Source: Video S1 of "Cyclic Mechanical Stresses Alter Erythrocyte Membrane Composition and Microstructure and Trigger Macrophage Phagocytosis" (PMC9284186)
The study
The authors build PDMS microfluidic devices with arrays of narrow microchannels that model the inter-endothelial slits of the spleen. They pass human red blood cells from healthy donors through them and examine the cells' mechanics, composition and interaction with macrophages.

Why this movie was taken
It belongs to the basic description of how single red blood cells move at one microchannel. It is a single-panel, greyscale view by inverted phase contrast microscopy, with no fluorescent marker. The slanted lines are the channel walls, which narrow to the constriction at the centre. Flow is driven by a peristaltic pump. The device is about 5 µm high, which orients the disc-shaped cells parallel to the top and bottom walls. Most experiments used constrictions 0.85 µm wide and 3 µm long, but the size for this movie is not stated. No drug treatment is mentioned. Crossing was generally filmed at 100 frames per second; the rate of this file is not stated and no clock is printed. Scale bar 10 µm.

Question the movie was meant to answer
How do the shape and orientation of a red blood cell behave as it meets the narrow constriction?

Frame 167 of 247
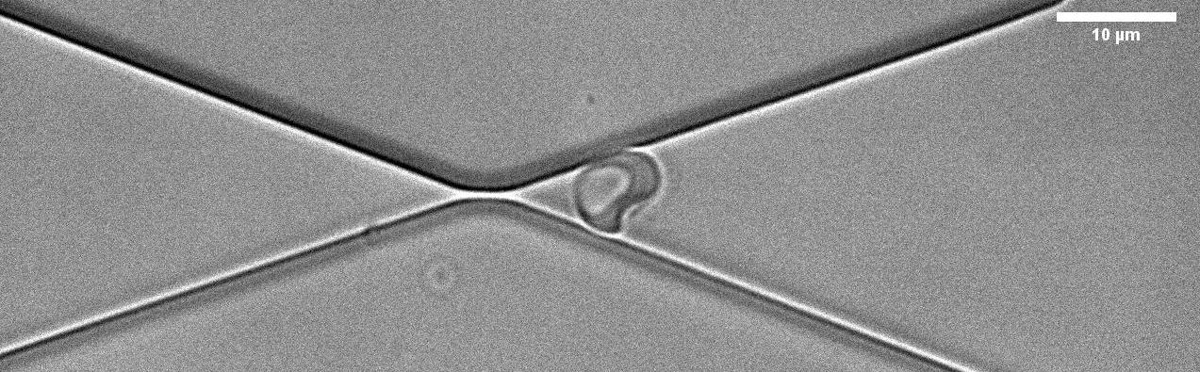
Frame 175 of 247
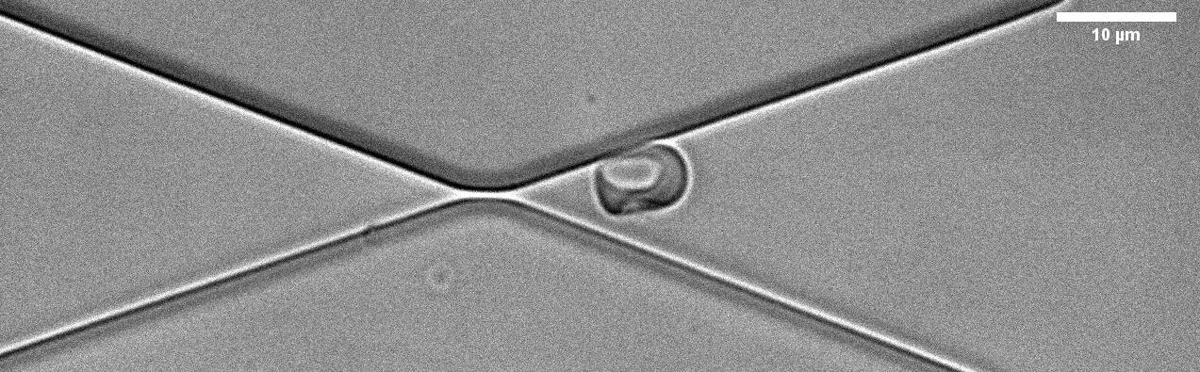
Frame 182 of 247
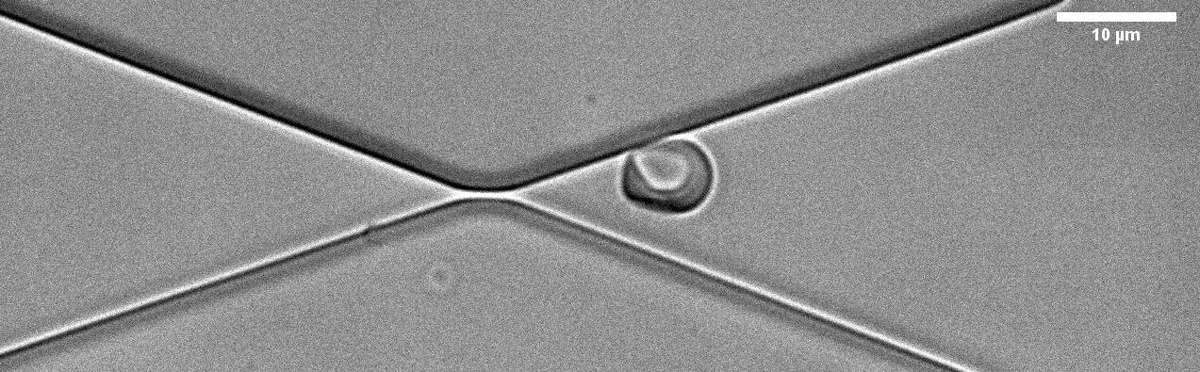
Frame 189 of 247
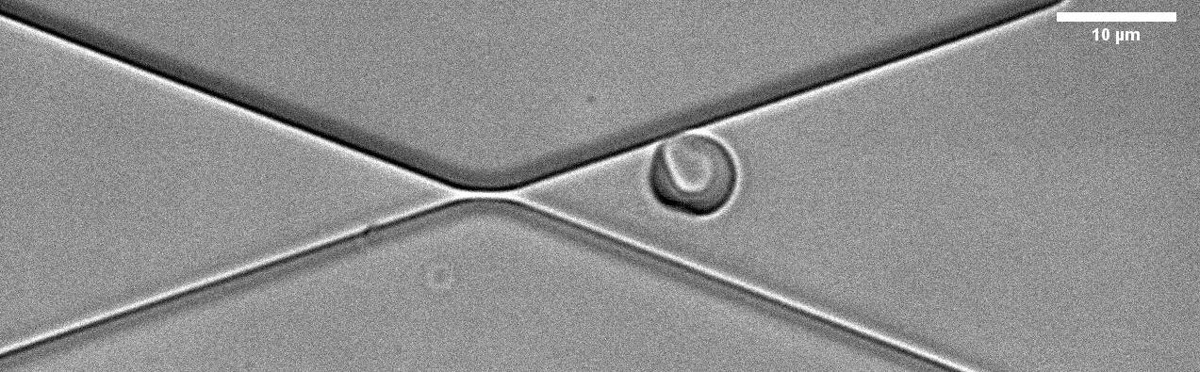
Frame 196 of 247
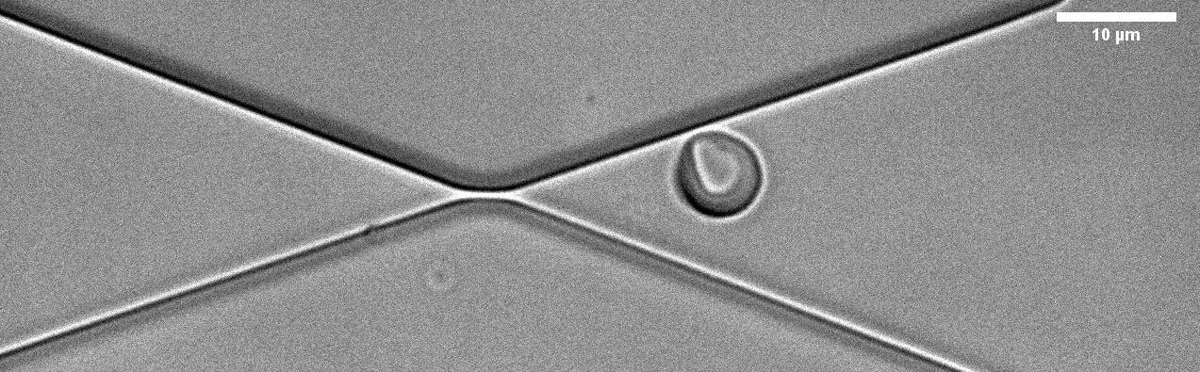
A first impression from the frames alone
The late turn may be the tail of one large, slowing, one-way swing that starts at the exit buckle. Seen: the dimple axis leans one way around 162-169, lies along the flow at 175, leans the other way by 182-189 and ends across the flow at 247. Joined together, this is roughly 90° from 175 and perhaps more from 167, fast early and slow late. The notch region also migrates from the front free side through the free side to the rear. The notes count only 25-35° after rounding. Inference: the early turning has the sense expected from drag on the lobe lagging at the wall the cell then leaves. Without inertia this cannot coast, so the later part needs elastic unshearing, membrane circulation or changing tilt. The spreading flow also pulls a pattern toward the cross-stream direction, but the nearly constant outline shows the cell does not simply deform with the fluid. The dimple changes shape, so its axis may not mark the same membrane throughout.

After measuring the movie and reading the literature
Squeezed red cell's dimple turns in stages afterwards
In the one red blood cell filmed folding through a narrow slit, the dimple afterwards turned about 90 to 125 degrees in one direction, fast while the cell regained its shape against the wall, then almost stopping, then slowly together with the outline; whether the membrane itself turned is untested.

Tests that would decide the mechanism, a membrane marker, more folding cells and a simulation, could not be run. Everything below concerns one folding cell.

A red cell that has folded through a slit comes out bent, with a lobe near each wall. The first reader proposed that its late turn is the tail of one large, slowing, one-way swing starting at the exit. The turning is real; the single swing is only partly supported.

Seen. The dimple lies along the flow at frame 176, reaches -63° at 200 and ends at -87°, about 89°, or about 125° counted from its looser position at 167. The notch moves from the front-lower to the rear-lower side. But just before, at 158-166, dimple and outline axes turned the opposite way by about 30-37°. And the turning is not one decay: 2-4° per frame to 198, nearly stopped at 207-214 (95% -0.25 to 0.06), then -1.2 (-1.31 to -1.05) at 215-222, while cell speed held.

The stages differ. In the fast stage the cell touches the walls, and dimple elongation falls to 1.3 before growing along another axis, so part of the swing is axes exchanging during shape recovery. Polar correlation, at -46° for the dimple over 180-240, is indeed smaller than the axis change. The dimple's narrow end does move steadily. In the late stage dimple and outline turn about 25° together. The outline result, -26°, holds with the dimple tip masked (r 0.98 against 0.69) and imposed rotations are recovered; from the pause onward the match is weaker (0.83-0.86).

Against real body turning, rim shading outside the tip sector does not turn (0 to -6°). It was one-sided before entry too, so it may be tilt or optics; it neither proves nor rules out spin.

Untested: cause. Spreading flow alone falls short (-77° at most against -87°) but could supply over half of the late turn. Wall shear should act the other way, if the entry flow profile in Supplementary Fig. 2 holds at the exit. Stored shear, membrane circulation and spin remain open.

The one other movie, a twisting cell, barely turned after exit; it is not a matched repeat. The paper uses this movie as an example of folding, with stills ending before the swing, and no figure opened plots orientation. PMC7303906 already fits exit recovery and remarks that centring prevents rotation. What is left is an unmeasured detail in one cell. A fair next test: many folded cells leaving toward either wall, with a bead on the membrane; the turn should mirror.

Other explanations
A. One decaying swing (first reader), about 15%. For: one direction overall after 167, and the broad trend is roughly exponential. Against: opposite turn just before; pause and restart with non-overlapping intervals; early axis exchange. One cell, so the pause could be incidental.
B. Rolling or wall shear driving the late turn, under 10%. Supplementary Fig. 2b shows flow slower near side walls, measured at the entry. If the exit is alike, the upper side is held back and the cell should turn anticlockwise; it turns clockwise. The flow around this cell was not measured.
C. Spreading flow dragging the pattern crosswise, about 10% as sole cause. From 200, full affine deformation gives -76.6°, rigid aspect 1.08 -65.4°, aspect 1.5 -70.0°; seen -86.9°. Affine stretch should also raise elongation, which did not rise overall. It may contribute over half of the late part if the dimple deforms with the fluid.
D. Changing tilt or an optical effect, about 15%. For: rim shading is fixed in the lab, also one-sided before entry (196-221°). Against: a fixed shading gives no sign of changing tilt, and the outline turns with the dimple even with the tip masked. Not excluded, and a fixed shading cannot rule out spin either.
E. Tracking artefact, under 5%: two segmentations agree, null and imposed rotations recovered, no duplicate frames.

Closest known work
Nearest opened: PMC7303906 (passages). Same: single red cells leaving a constriction in phase contrast, exponential shape recovery. It states that repeated constrictions centre cells, make the exit deformation symmetrical and 'prevent them from rotating', so rotation of off-centre cells is implied but not measured in the passages read. Differs: 5 µm constriction, 10 µm height, deformation index only.
PMC8303182 (passages): cells in obstacle arrays tumble, bend up to 90° and recover; no dimple angle.
PMC12388591 (passages): contour recovery after constrictions; no turning in the passages returned.
PMC8585870 (passages): splenic-slit device with height chosen to avoid rotation; no exit turning in the passages returned.
PMC8767062 (search abstract only, not opened): flip-flopping in shear.
PMC10622898: tried, not available, so a close splenic-slit study is unread.
Left as new: only the angle-time record of one cell, with its near-stop and restart.

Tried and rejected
Single exponential (structured residuals). Affine and rigid-ellipse predictions (fall short). Rim darkness as a body marker: with the tip masked it does not turn; it was one-sided before entry as well, so it may be optical or tilt. Polar correlation over 180-240 gave -46° (dimple) and -49° (rim), less than the axis change of about 70° over similar frames, with weak matches (0.66-0.70) in the first step: this agrees that part of the axis swing is not pattern turning. The whole-rim figure includes the dimple-tip streak. The same cell before entry gave scattered steps (+13, -15, then -7 to 0°), too noisy for a control. First ring segmentation took open rings before about 195; redone. Conversion to seconds dropped: the file's rate is not stated.
Not possible here: membrane-bound marker, second folding cell, simulation.

